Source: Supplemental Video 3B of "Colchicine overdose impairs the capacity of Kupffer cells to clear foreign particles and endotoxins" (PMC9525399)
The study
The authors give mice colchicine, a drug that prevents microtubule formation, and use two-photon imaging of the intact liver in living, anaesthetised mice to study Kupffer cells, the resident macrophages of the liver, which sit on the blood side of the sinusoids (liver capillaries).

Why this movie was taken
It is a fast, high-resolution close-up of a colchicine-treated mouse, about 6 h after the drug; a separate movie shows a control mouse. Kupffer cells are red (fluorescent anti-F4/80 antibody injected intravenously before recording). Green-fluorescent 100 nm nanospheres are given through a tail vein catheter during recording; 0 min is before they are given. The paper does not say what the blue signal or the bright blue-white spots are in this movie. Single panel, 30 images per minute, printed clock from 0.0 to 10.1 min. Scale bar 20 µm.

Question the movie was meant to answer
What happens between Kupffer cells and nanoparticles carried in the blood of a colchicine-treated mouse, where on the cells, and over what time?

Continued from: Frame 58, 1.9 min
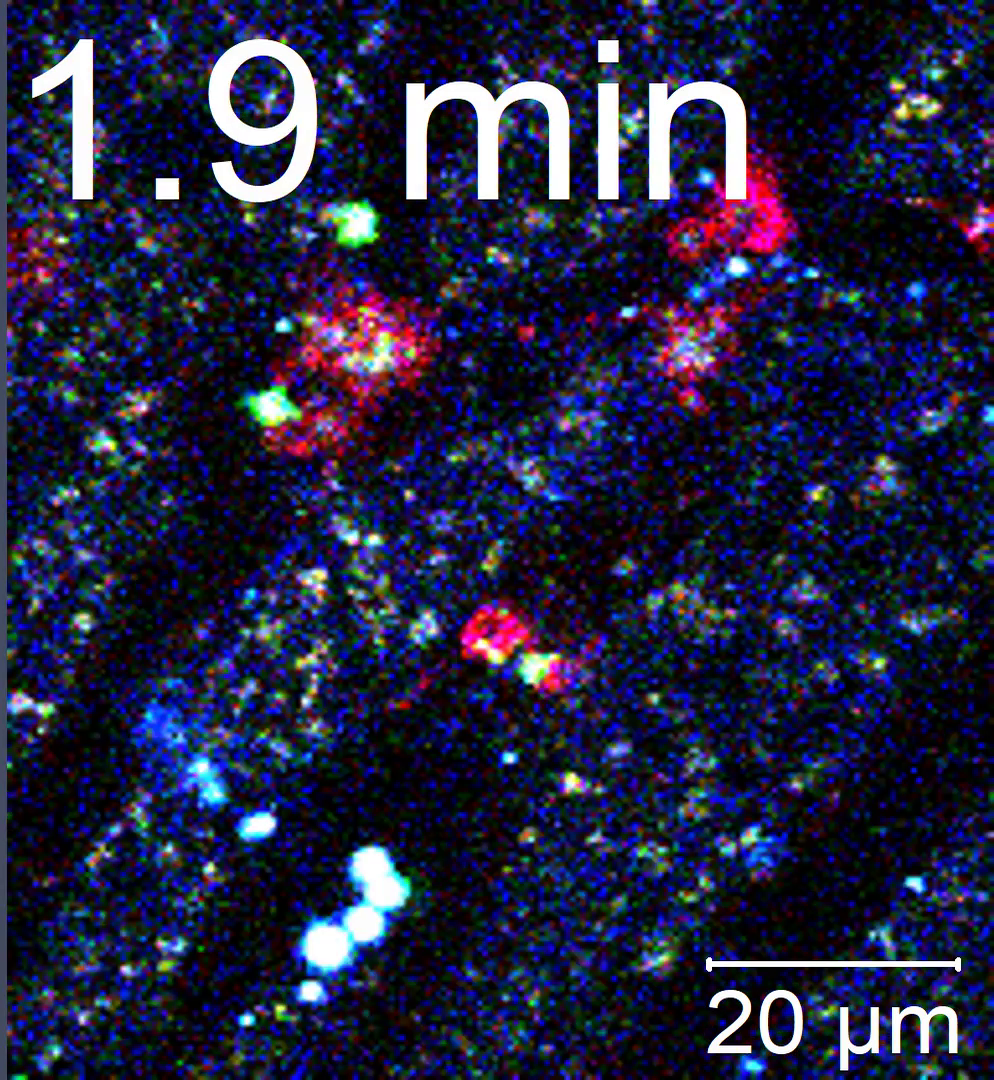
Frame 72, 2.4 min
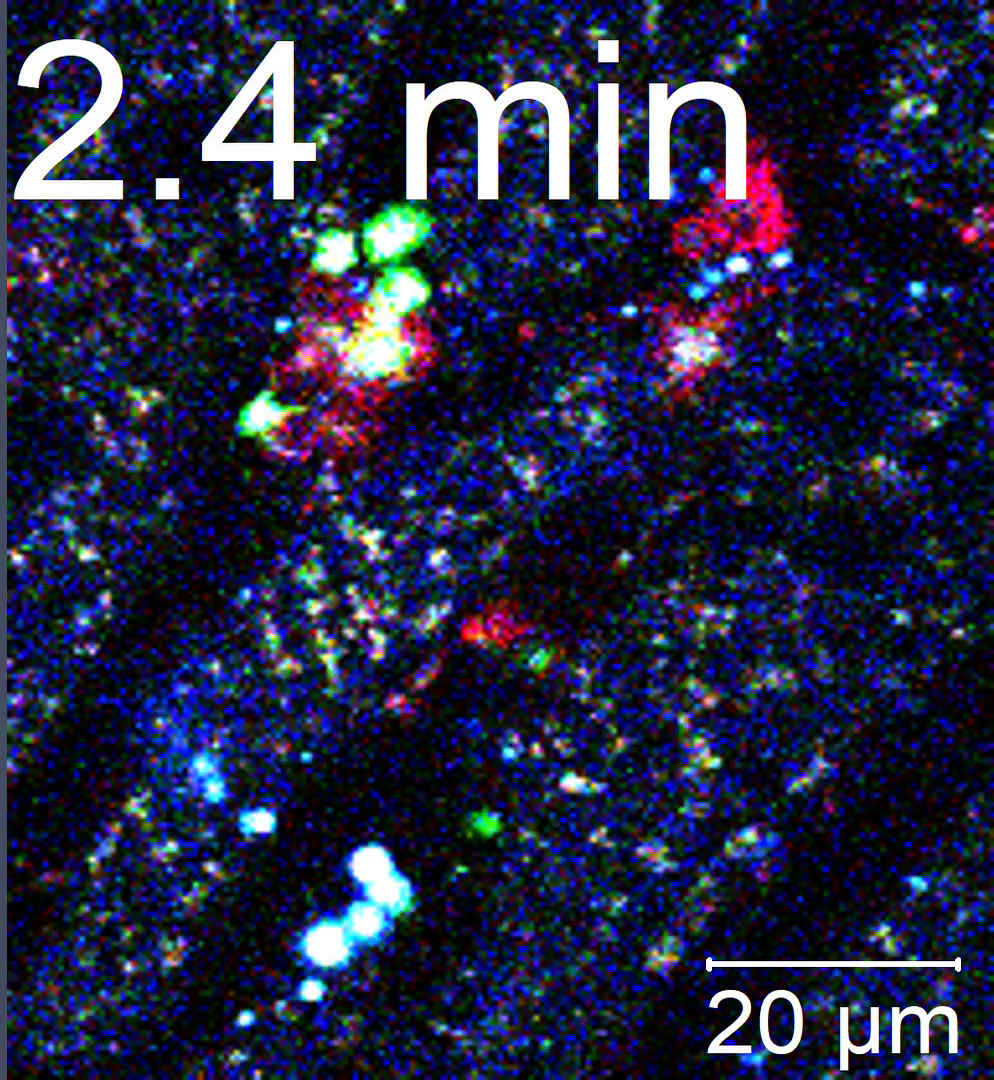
The broad Kupffer cell is gathering nanosphere clumps on the side opposite its notch deposit. The clump first seen at 1.9 min was caught, not passing: it drifted about 2 µm toward the cell and then held for roughly half a minute beside an F4/80-positive lobe. Around 2.2 min a second, larger clump came to rest against it. By 2.3 min a string of clumps, each about 3–5 µm, ran from there onto the cell's main lobe, and it is still there at 2.4 min.

Contact is therefore stepwise, with long quiet spells and then several arrivals within seconds, probably as aggregates touch the membrane or clumps already bound. Ten seconds is too short to tell firm holding from a slow passage. The main lobe's brightening partly overlaps its earlier bright content, but its continuity with the string points to spheres over the lobe. Such rapid arrival fits surface landing better than internal transport, so uptake remains unproven.

The notch deposit stays marginal but begins to slide along the cell edge, about 1 µm from the notch toward the tip of the lower lobe, as the string arrives; small bodies beside the cell do not move with it. The elongated cell shows no clear gain. The small cell's deposit dims together with its F4/80, so a focus shift is likelier than loss.

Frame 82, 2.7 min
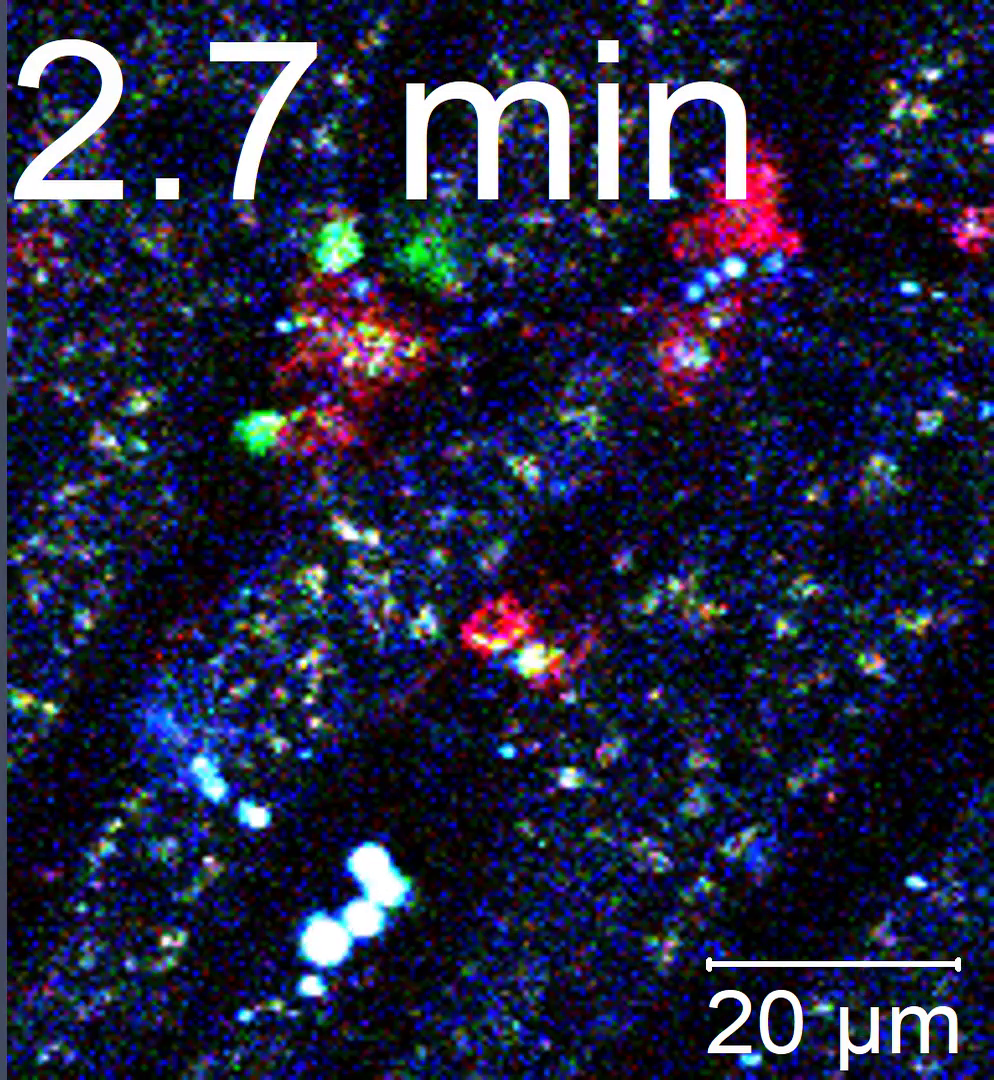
The broad Kupffer cell loses the string of nanosphere clumps, so most of that contact was transient. The clump on the main lobe slid across the cell at about 1 µm/s for several seconds, then vanished by 2.5 min along with the larger clump beside the first. The lobe returned to speckled F4/80 with no more nanosphere signal, relative to its other content, than before the string, so passage in the blood or detachment under flow explains this better than engulfment.

The first-caught clump has now held for about 45 s. The notch deposit has stayed attached for about 2 min but kept sliding until 2.6 min, about 2 µm in all, from the notch to the tip of the lower lobe. It stayed compact in every frame, so it was probably dragged along the membrane by flow without letting go, and not drawn inward. Adhesion therefore survives colchicine but varies between clumps, perhaps with the number of receptor contacts. A dim, diffuse clump at 2.7 min may be a new arrival or out of focus.

A spindle-shaped aggregate passed the small cell at 2.6 min without sticking. That cell's deposit still sits between its two F4/80-positive parts; both brightened together, so focus remains a likely cause. No inward transport is evident.

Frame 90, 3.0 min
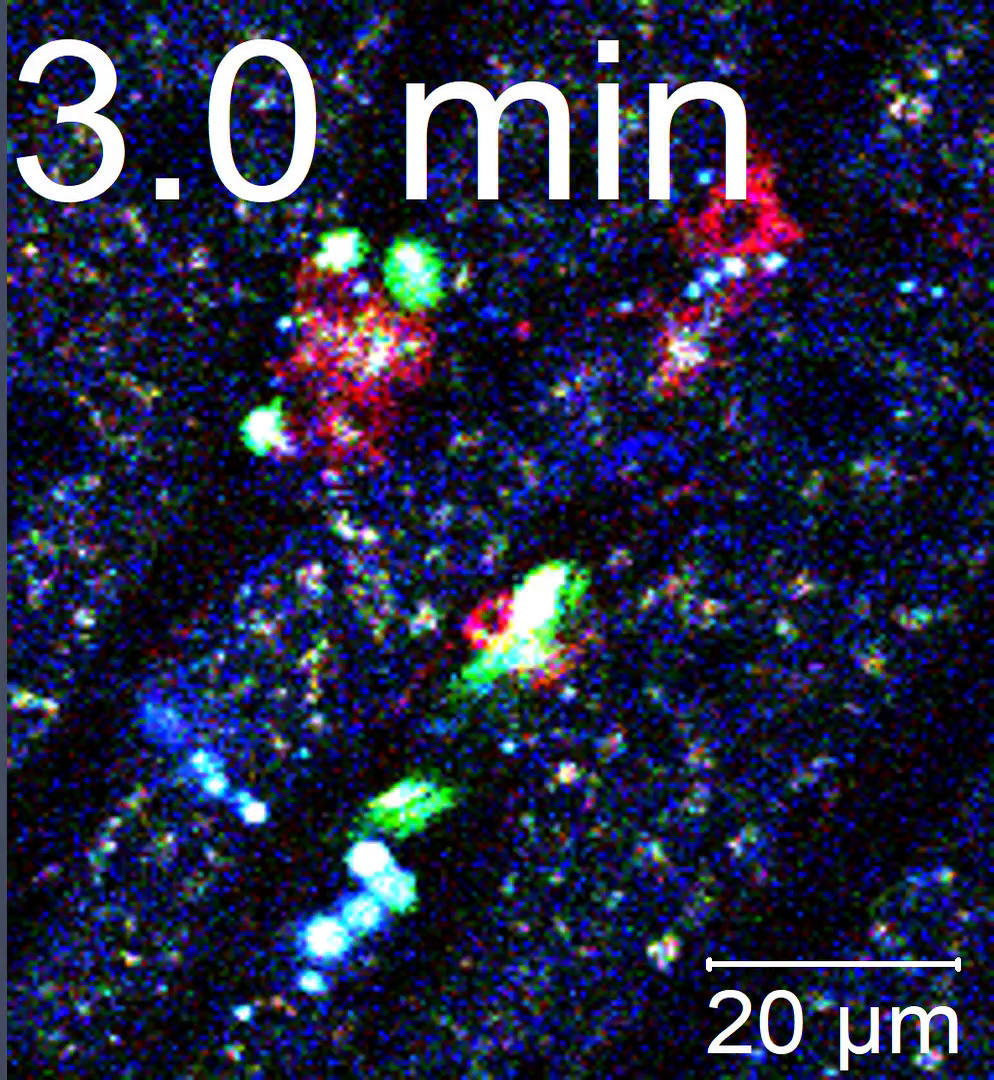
The broad Kupffer cell now has a third nanosphere clump at its margin. The dim clump I could not place at 2.7 min was a real arrival, partly out of focus. It sharpens within seconds into a body about 4 by 6 µm beside the main lobe, but it is not fixed: over 15–20 s it creeps about 3.5 µm closer to the lobe, as if rolling slowly along or above the membrane. The first-caught clump and the notch deposit, now on the lower lobe's tip, hold, for about 1 min and well over 2 min. All three sit at the periphery, so binding persists after colchicine while cargo has not visibly moved inward. The main lobe's brief brightening reversed, so it is not evidence of uptake.

At 3.0 min, after a quiet spell, the blood delivers a fresh pulse: a mass about 14 µm long lies across the small Kupffer cell and hides its deposit, with a separate clump 8–9 µm long downstream near the chain. Earlier masses slid past this cell, so contact in one frame is not yet capture; what remains afterward will tell.

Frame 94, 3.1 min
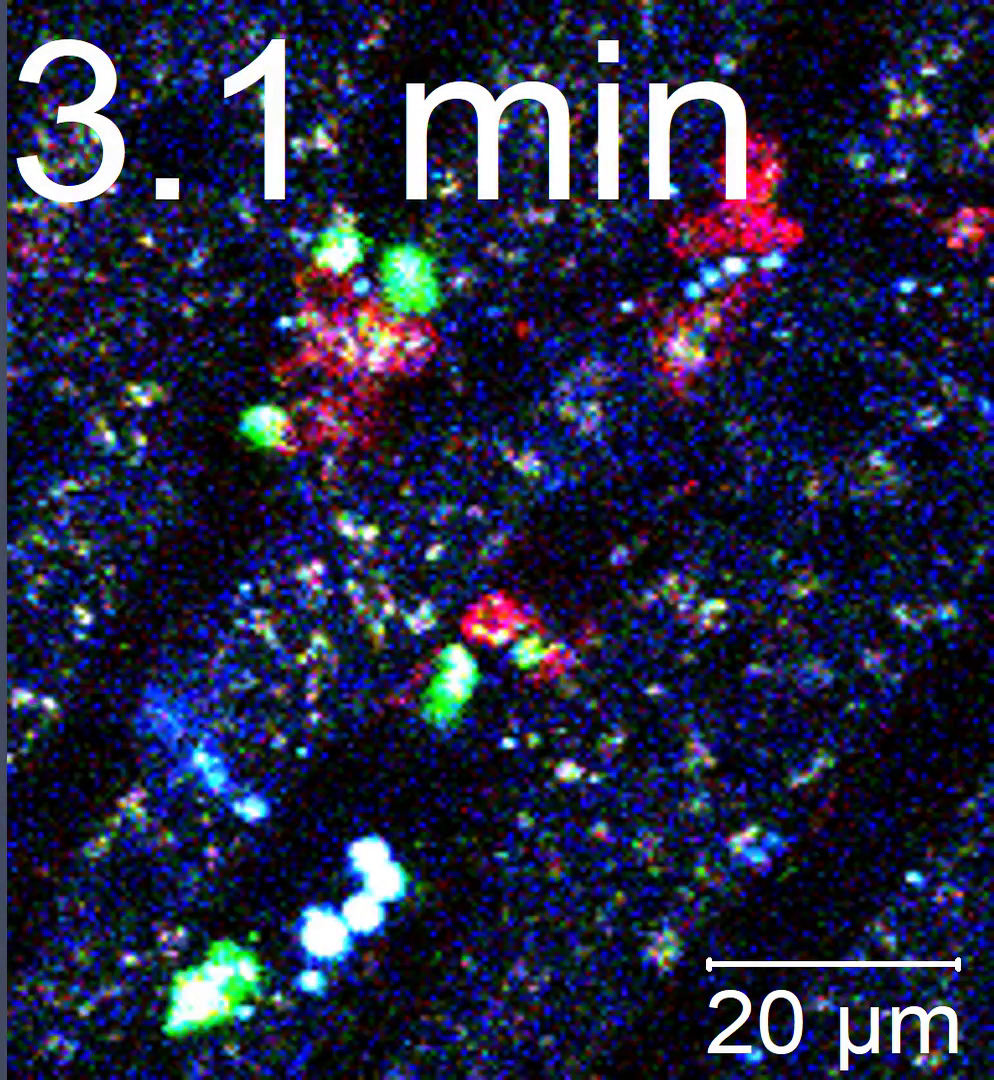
The blood sweeps the latest aggregates past the small Kupffer cell without adding a lasting load. The 14 µm mass draped over it and the clump downstream are both gone within one 2 s frame. If they stayed in the sinusoid's plane, the larger one moved at roughly 20 µm/s or more, so the slow crawl of earlier masses does not apply to every aggregate; local flow or wall friction probably varies. The uncovered deposit still sits between the cell's two F4/80-positive parts at about its earlier size, so even direct overlap with a large mass need not produce capture.

After about 6 s of quiet, a new clump roughly 6 µm long lies between the cell body and its thin process, while another passes beyond the chain. The first is well placed for capture by the process, but one frame cannot show attachment.

The broad cell keeps all three marginal clumps. The two older ones are steady, while the newest goes on creeping toward the main lobe, nearly 1 µm in about 8 s, so it is held loosely if at all. None has visibly entered the cell, so contact at the surface remains the simplest reading.

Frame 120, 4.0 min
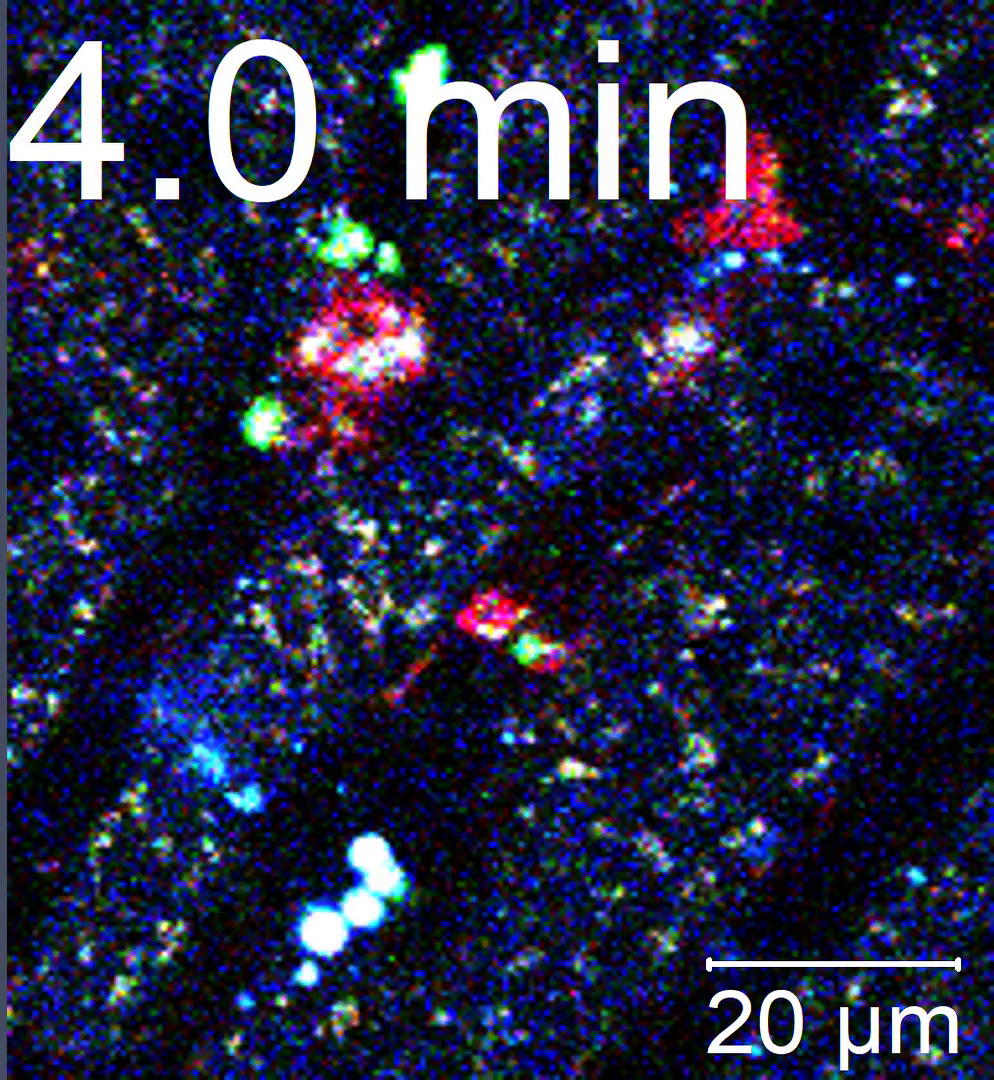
The broad Kupffer cell turns over its marginal load, losing one nanosphere clump and gaining a smaller one. The third clump slides about 4 µm onto the main lobe between 3.2 and 3.3 min, brightens the lobe's signal for a few frames and is gone by 3.3 min, about 35 s after it arrived. Like the earlier string, it crossed the lobe and left, so the brightening, part of which is a focus shift shared with the elongated cell, is not uptake. A small clump appears nearby at 3.7 min, comes to lie beside the first-caught clump and is still there at 4.0 min, probably slowed by the membrane or by spheres already bound.

The first-caught clump has now lasted about 2 min and the older deposit on the lower lobe's tip over 3 min, neither moving inward. The main lobe's bright content and dark centre at 4.0 min resemble its pre-injection material, so they are not by themselves evidence of new cargo.

The small cell did not capture the clump beside its process. A 6 µm clump near the chain stalls for about 8 s around 3.4 min and leaves. Another mass has stayed upstream of the broad cell since 3.5 min without visible F4/80, perhaps held by endothelium or an out-of-plane Kupffer cell.

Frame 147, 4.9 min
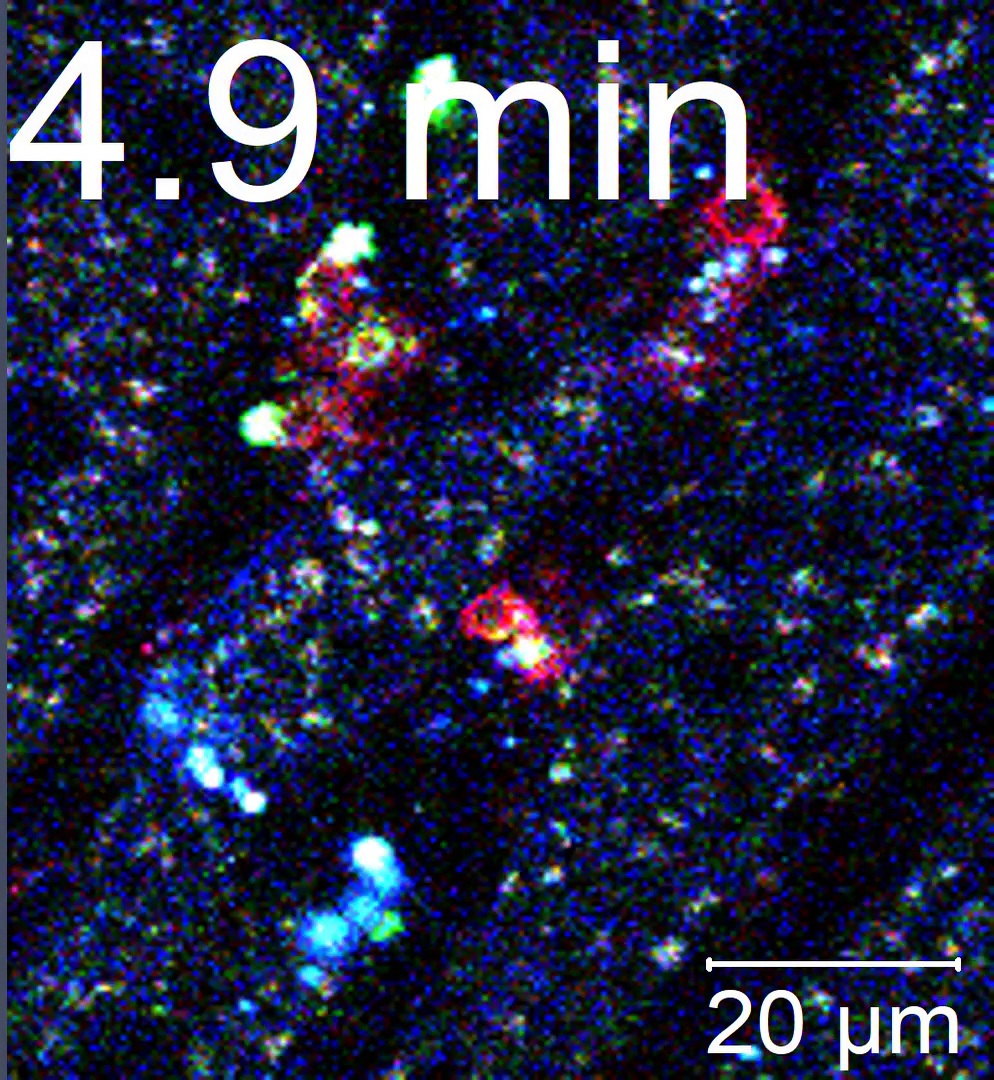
The broad Kupffer cell keeps its two firmest nanosphere clumps at its edge. The smaller recent arrival slips onto the edge of the main lobe at 4.2 min and is gone by the next few frames, so that contact was also weak. The deposit on the lower lobe has now lasted over 4 min and the first-caught clump about 3 min.

From 4.7 min, F4/80-positive membrane can be seen reaching from the cell body to the first-caught clump, which sits at its tip. This strengthens the case for binding to the cell. The neighbouring cells turn ring-like and the chain dims at the same time, so a change of focal plane probably revealed this arm; growth need not have occurred. In the same plane the main lobe shows a 3–4 µm ring of granules with more nanosphere signal, relative to the rest of their signal, than before injection. Some spheres have probably joined this lobe, on its surface or inside.

The elongated cell's lower tip now carries a small nanosphere spot that was absent before injection, its first visible capture, whenever it arrived. The upstream mass still holds, for well over a minute, without visible F4/80. A single streak at 4.4 min shows particles still circulating, but no clump visibly moves inward.

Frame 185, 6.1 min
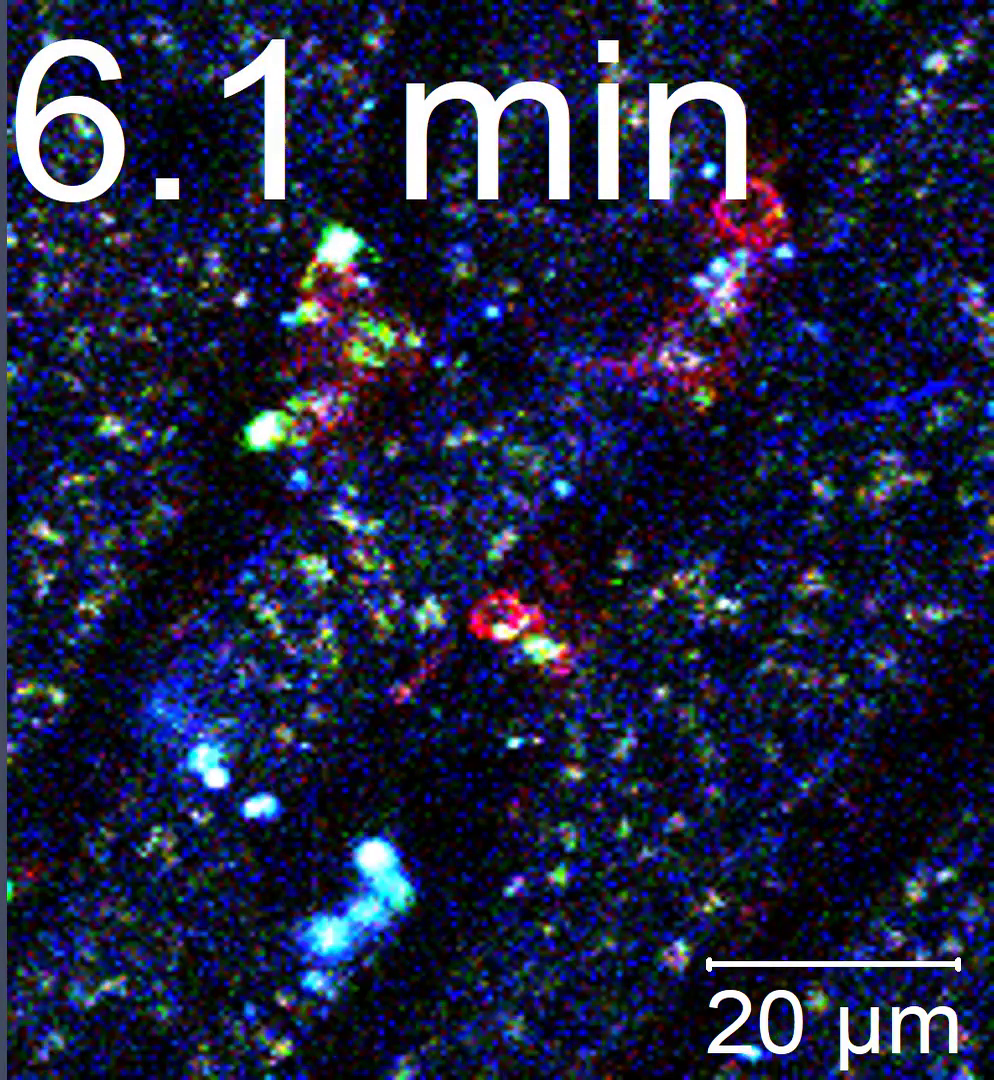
The broad Kupffer cell keeps its two firmest nanosphere clumps outside its main body: the older deposit, on the lower lobe, has now held for about 5.5 min and the first-caught clump for just over 4 min. At 5.4 min the blood drives a nanosphere streak more than 30 µm long past this side of the cell within one frame; both clumps survive and neither visibly grows. The first-caught clump and its F4/80-positive arm dim together in brief dips between 5.2 and 5.7 min. Moving through focus together supports the earlier reading that the clump is bound at the arm's tip.

The upstream mass shifts several micrometres toward this cell from about 5.1 min, pauses until about 5.7 min, then slides on to touch the first-caught clump at 5.8 min and is gone in the next frame. Flow probably dislodged it, and even direct contact with a bound clump did not hold it.

Granules near the lower lobe and in the main lobe now carry about twice the nanosphere signal, relative to their other signal, that the lobe had just before arrival. Hepatocyte granules have hardly changed, so a little cell-associated uptake or binding is likely. The bulk of the cargo has not moved inward, as would be expected if colchicine impairs internalisation or transport; this movie alone cannot test that.

